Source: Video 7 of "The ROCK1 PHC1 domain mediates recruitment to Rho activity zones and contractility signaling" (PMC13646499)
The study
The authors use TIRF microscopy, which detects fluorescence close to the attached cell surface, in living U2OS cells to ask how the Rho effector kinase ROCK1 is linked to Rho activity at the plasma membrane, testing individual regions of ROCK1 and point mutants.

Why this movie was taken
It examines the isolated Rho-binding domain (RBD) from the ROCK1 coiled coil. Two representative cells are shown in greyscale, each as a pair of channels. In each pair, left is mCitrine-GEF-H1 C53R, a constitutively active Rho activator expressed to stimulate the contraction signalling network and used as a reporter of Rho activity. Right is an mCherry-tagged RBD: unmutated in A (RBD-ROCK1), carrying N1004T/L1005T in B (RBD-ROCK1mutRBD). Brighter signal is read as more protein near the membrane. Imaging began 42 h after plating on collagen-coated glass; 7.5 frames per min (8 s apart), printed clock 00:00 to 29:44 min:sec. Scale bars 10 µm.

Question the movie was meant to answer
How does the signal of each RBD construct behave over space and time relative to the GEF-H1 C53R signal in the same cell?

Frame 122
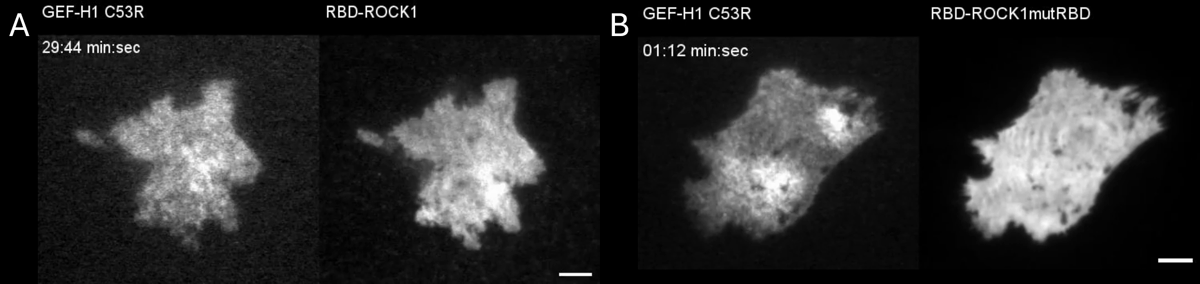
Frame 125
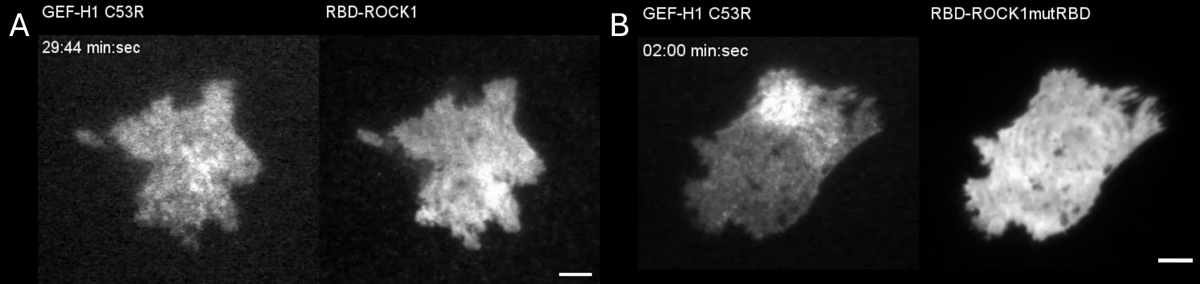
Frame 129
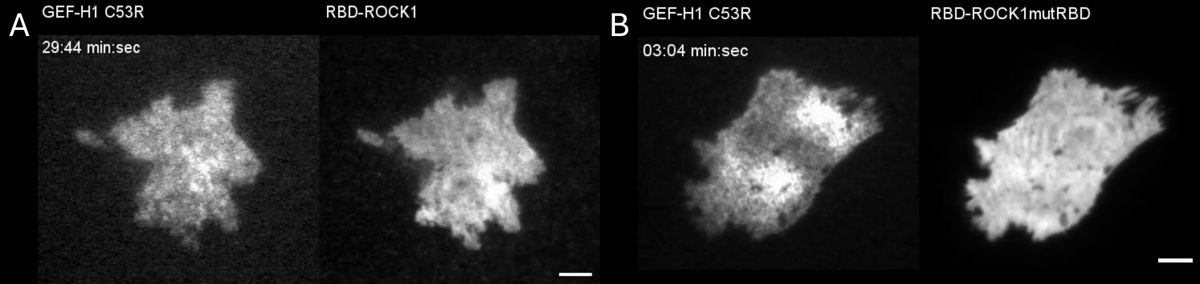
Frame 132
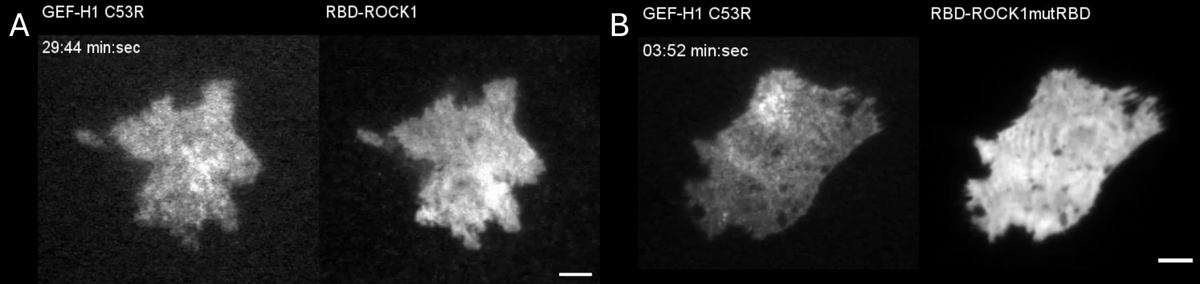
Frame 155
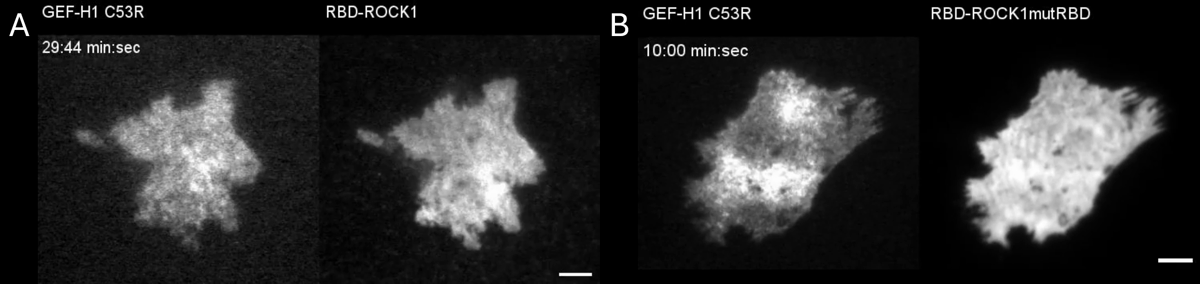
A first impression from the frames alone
Waves repeatedly skirt a stable central zone that remains within TIRF range. Seen: a zone roughly 24 by 16 µm stays low in GEF-H1 during strong activity on both sides (03:04, 10:00, 14:16, 17:52, 27:52, 28:24), while the mutant RBD fills it about as well as neighbouring membrane. Inference: the zone is poorly excitable rather than out of contact, perhaps because of the cortex, a nucleus pressing on it, or low Rho or GEF supply. It would act as an obstacle that forces waves through the flanks and gives the cell two partly independent regions.

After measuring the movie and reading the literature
Rho waves detour around a silent cell zone
In one cell, waves of a Rho-activator signal failed to reach the middle of a fixed strip still visible in the microscope's surface layer, and the only route seen between the two active halves was around one flank, where 5 of 12 clearly assignable pulses got through; why the strip is silent was not tested.

What cannot be tested comes first: nobody stimulated the silent strip, and no nuclear, actin or membrane marker is present, so its cause and its 'low excitability' are inferences. The claim concerns one cell.

In cell B, GEF-H1 C53R pulses sweep the lower body and the upper right but leave a strip between them dark. Over 108 distinct frames it covers about 190 µm2, some 28 by 9 µm. Its GEF signal varies little (CV 0.08, against 0.24 and 0.23 beside it), equally so in each third of the recording. Membrane elsewhere with the same resting GEF signal pulses about three times as strongly (127 versus 38), so lack of resident GEF is unlikely. The strip was drawn on low amplitude, the cell edge is also quiet, and the strip's small fluctuations follow its neighbours.

The mutant RBD, which does not follow Rho, is an accidental control. It is as bright in the strip as above it, dimmer than below, with slightly weaker texture. A lifted membrane is unlikely but not excluded.

The reader inferred that waves are forced through the flanks. That is half right. No pulse reached the middle of the strip and none passed the left flank. At the right flank, of 16 lower-body pulses, 5 clearly crossed, 7 failed or faded and 4 were simultaneous, reverse or ambiguous. All 5 crossings came at least 2.9 min after the previous flank pulse and 6 of 7 failures within 1.9 min; one failed after 3.2 min. This resembles rate-dependent block in the heart, but from 12 events assigned by eye. The zero-lag coupling test was inconclusive, and lagged correlation was stronger with the flank leading (0.39) than with the lower body leading (0.31). Neither independence nor one-way traffic is established.

Comparable silent interiors appear in 2 more of 17 cells. V2 cell B had no GEF events centrally against 6 to 14 at its borders, though its second channel did not confirm the gap. V8 cell A had one event in a dim, nucleus-like disk against 7 or 8 outside, yet 5 events elsewhere in its band. Fourteen cells lacked an evident zone, and the automatic screen separated 7B poorly. The nucleus is a candidate; stress fibres, adhesions or myosin are alternatives.

The passages of the paper searched discuss only loss of RBD recruitment here. Figure S3 was not supplied and remains unseen; both supplements were irrelevant. Kamps 2020 describes waves, merging and annihilation in this network. What remains is a fixed silent strip with one conducting flank: a new case of a known kind.

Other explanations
1) Membrane lifted out of TIRF range (about 10%). Against: amplitude drops threefold at matched baseline while GEF baseline drops about 9% and RBD equals one rim. For: RBD texture slightly weaker; deep cytosolic light could hold up the baseline; no membrane marker.
2) Nucleus pressing on basal membrane (about 35% as the CAUSE; compatible with the main claim, untested). For: in V8A a dim nucleus-like disk lies in the silent band (baseline 61 versus 74-84; relative amplitude 0.22 versus 1.5-1.8; 1 event versus 7-8); a faint dim oval overlaps part of the 7B zone. Against: GEF and RBD dim patches in 7B do not coincide well and the zone is longer; the V8A band continues beyond the disk; 14 of 17 cells showed no such zone.
3) Local GEF-H1 shortage (about 8%). Against: baseline-matched membrane pulses normally. Does not exclude low Rho, excess GAP or myosin.
4) Stress fibres, adhesions or myosin-rich cortex (about 25% as cause). Not testable here.
5) Waves simply not visiting the strip (about 12%). Against: repeated arrest at the same borders in all three thirds. Not excluded without local stimulation.
6) Display, saturation or repeated frames (<2%): checks.

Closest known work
NEAREST OPENED: PMC7710677 (Kamps 2020; passages read). Same: U2OS, GEF-H1 C53R, Rho pulses and propagating waves, wave fragments that annihilate, merge and change direction; names the nucleus as a possible source of viscoelastic counterforce on myosin. Left as new: a fixed silent interior strip with traffic around one flank and partial failure there (1 cell); not in the passages read.
PMC5904302 (review; passages read): refractory phases and period doubling of cortical rhythms; no subcellular obstacle in passages returned.
PMC11378911 (passages read): excitable Rho in endothelial cells; lower central FRET signal attributed to geometry.
Abstract only: PMC8484676 (coexisting Rho wave domains in starfish oocytes, model), PMC8479871 (curvature pins and guides excitable waves, Dictyostelium), PMC11966648 (Rho-GEF-H1-myosin model).
Graessl et al. 2017, the founding paper, was not found by title search and is unread; it could describe such zones.

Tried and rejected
Zero-lag coupling test: inconclusive. Lagged correlation: above null in both directions, larger with flank leading. Early idea that the silent band runs edge to edge: rejected, the right flank conducts. Nucleus position from dim patches: suggestive only. Deep-interior index over 17 cells: crude crops and edge artefacts; ratio of deep to intermediate activity was 1.0 in 7B itself and 0.88 in 8A, so it only picks out 2B (0.33), and the low fraction (2B 0.74, 8A 0.55, 7B 0.31) is close to cells without a clear zone (1B 0.25, 8B 0.23). Strict refractory threshold: exception at 24.5 min. V8A band ROIs outside the disk still had 5 events (relative amplitude 0.73 and 0.44), so only the disk is strongly silent. V2B response channel did not confirm the gap (response amplitude 48 inside versus 29-54 outside; channels unregistered, negative background-corrected values).

